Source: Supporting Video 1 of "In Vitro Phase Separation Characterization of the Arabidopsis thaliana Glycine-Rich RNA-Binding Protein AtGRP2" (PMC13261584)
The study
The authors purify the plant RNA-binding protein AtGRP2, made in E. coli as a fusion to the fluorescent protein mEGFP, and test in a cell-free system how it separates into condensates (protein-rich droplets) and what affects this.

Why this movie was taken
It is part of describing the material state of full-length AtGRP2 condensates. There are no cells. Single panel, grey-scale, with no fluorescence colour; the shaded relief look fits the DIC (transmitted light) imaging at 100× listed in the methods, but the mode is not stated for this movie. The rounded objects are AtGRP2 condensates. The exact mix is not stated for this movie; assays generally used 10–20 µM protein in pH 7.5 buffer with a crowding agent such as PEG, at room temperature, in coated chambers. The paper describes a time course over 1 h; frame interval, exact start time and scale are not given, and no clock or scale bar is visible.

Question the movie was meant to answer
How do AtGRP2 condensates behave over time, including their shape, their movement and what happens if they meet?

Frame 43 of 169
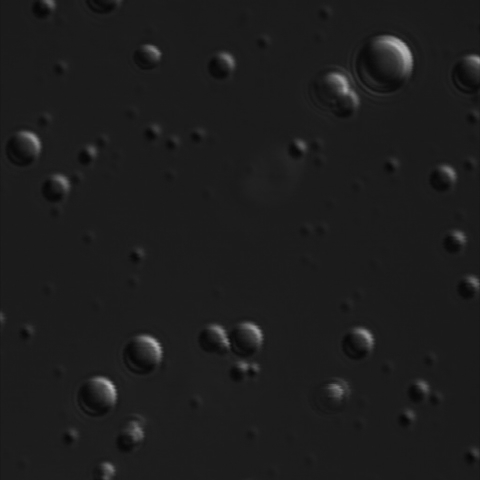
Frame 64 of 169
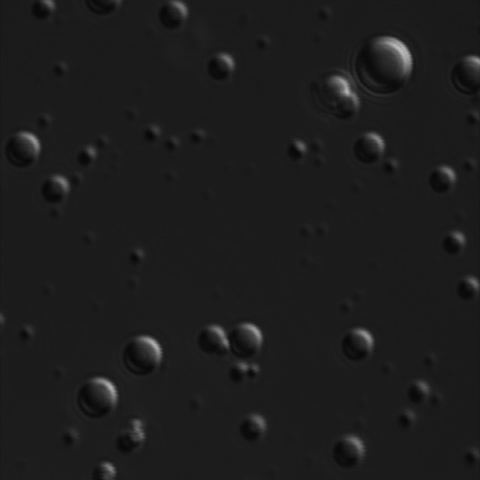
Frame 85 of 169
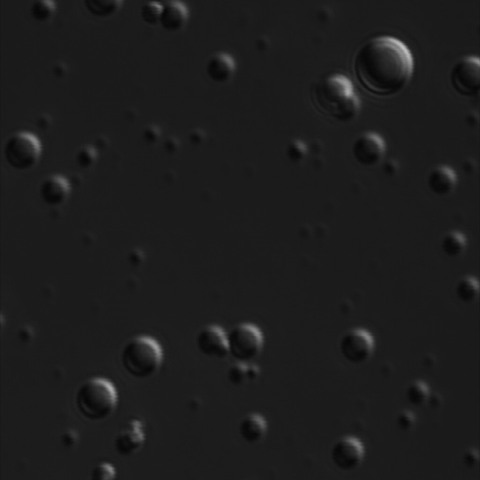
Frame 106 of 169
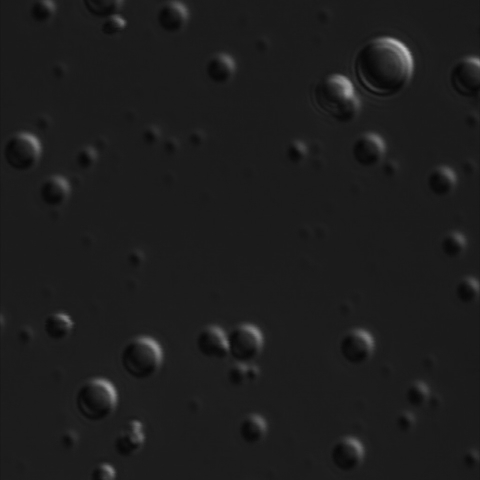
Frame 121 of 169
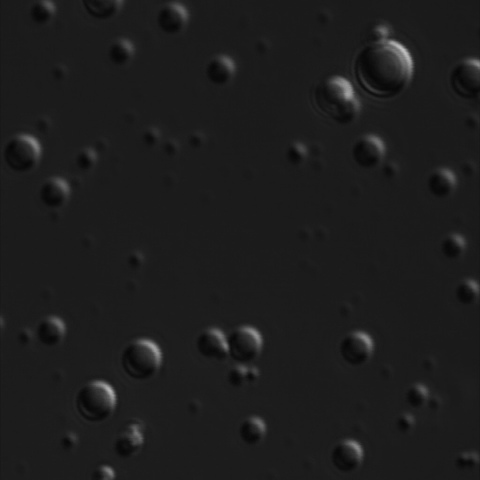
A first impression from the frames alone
A pair that arrived already joined stays as a tilted stack, apparently propped above the surface layer. Seen: two lobes become distinct around frame 34, stop by about frame 39 and keep a waist to frame 169. When focus shifts at frames 122-125 and small settled condensates sharpen, the smaller lobe gains a crisp rim while the larger one blurs. The larger lobe is also more blurred than the largest condensate, although a body of its size resting on the glass should have a lower centre. Inference: the larger lobe is probably held off the glass, leaning on its partner, on the flank of the largest condensate, or both. A freely movable liquid contact should fuse, slide or roll down, so a fixed tilted stack would suggest adhesive, tangentially locked contacts between condensates, from a gel-like skin, an aged interior or strong surface bridging. Contact with the largest condensate is not shown.

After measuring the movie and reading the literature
Protein droplet pair lands and stays tilted
In one movie, two protein droplets that arrived already joined came to rest with the larger one probably held above the glass, and they neither visibly merged nor moved again, as expected for sticky gel-like droplets.

The decisive test, a z-stack, does not exist for this movie, and no other movie can be opened. What follows concerns one pair of AtGRP2 condensates.

SEEN. A larger and a smaller lobe arrive from above the focal plane, drift and turn together to frame 38, shift once more between 39 and 40, then rest until the end with a visible waist. When focus changes at frames 119-126, the smaller lobe sharpens and the larger does not. The first reader's observation holds, with rest starting at 40.

HEIGHT, INFERRED. Settled droplets sharpen across the focus change, bigger ones less, as expected if a bigger sphere has a higher middle. On the rim facing away from its partner, the larger lobe scores 0.97, against 1.23-1.59 in ten isolated droplets and 1.45 and 1.36 in a settled side-by-side pair. Spacing gives a second check: two touching spheres of these sizes on glass should look about 31 px apart, but the lobes are 18-20 px apart. The larger lobe is therefore probably raised.

AGAINST. Rims facing a neighbour fall to 0.88 even in the settled pair, so overlap can imitate height. One settled droplet of similar size scored 1.03-1.24. The larger lobe's sharpness over time is irregular. The smaller lobe also scores low (1.20 against 1.31-1.50), so it may not rest cleanly on glass. In-flight spacing was 21-26 px, short of the 32 px for touching spheres, so partial merging is possible, although projection also shortens it. Circles were placed by eye.

SUPPORT, UNTESTED. The largest condensate seems too far away (estimated gap 8-20 px, assuming the small lobe is on glass). A hidden third droplet remains possible. Adhesion between lobes and to the glass is the simplest account. Because gravity on such small bodies is weak, a fixed tilt does not demonstrate locked contacts, a skin or an aged interior.

OTHER BODIES. Three more bodies have low focus ratios (0.42, 0.71, 0.62), but each overlaps a neighbour and lacked the overlap control.

KNOWN. The source paper already reports adhesion without fusion, clusters and about 20% FRAP recovery, citing this video. Its Fig. 2, graphical abstract and the supplement page viewed add nothing on height. FUS in PEG shows similar arrested fusion and clustering. What remains new is a probable three-dimensional detail of one pair, so interest is low.

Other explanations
1. A hidden third droplet supports the lobes: about 20%, compatible with stickiness. For: a small spot near (333,103) and the small lobe's low ratio of 1.20. Against: the spot changes with focus and may be diffraction.
2. Both lobes on glass, blur from DIC overlap: about 15%. For: overlap control 0.88, irregular curve, settled droplet at 1.03-1.24. Against: free rim 0.97 and short spacing.
3. Propped on the largest condensate: about 10%. For: adjacency. Against: estimated gap 8-20 px, which assumes the small lobe is on the glass.
4. Slow partial merging, with a true centre distance shorter than touching: about 15%. For: in-flight spacing of only 21-26 px against 32 px for touching spheres, and 19.8 to 17.7 px from frame 41 to 126. Against: in-flight values are projections, the later change is within placement error, and the waist persists.
5. Drift or repeated frames: under 3%.

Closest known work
Nearest: PMC13261584, the source (opened, passages): same protein, same movie, adhesion without fusion. New here: only the probable raised position of one lobe.
PMC6406554 (opened, passages): FUS fusion almost arrested in 150 mg/mL PEG8000, droplets cluster at the optical trap, lower FRAP recovery. Same non-fusing stickiness under PEG; different protein, no tilted stack in passages read.
PMC5927716 (opened, passages): hypomethylated FUS droplets collide without fusing; different cause.
PMC8924231 (opened, passages): simulated droplets arrested before fusion by maturation; no surface settling.
PMC11288893 (opened, passages): solid crust on aged FUS droplets over days to months; a candidate cause, untested here.
PMC11788481 and PMC7360371 (abstracts only): kinetic arrest of merging.

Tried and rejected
A check sharpness table discarded: several regions were misplaced; redone in a check after viewing the aligned field. An overlap control was added in a check: it kept the free-rim difference but showed partner-facing rims are unreliable (0.88, 1.11). Support by the largest condensate is not favoured. The lower lobe of the bottom-left cluster (0.72) was not used because of overlap. Gradual fusion could not be claimed or excluded from spacing. The automatic landing-time survey in a check gave frame 122 for the upper body because refocusing changed its look, so the visual and registration timing of 114-116 was kept. No tilted condensate stack appeared in the titles and abstracts shown by the searches.

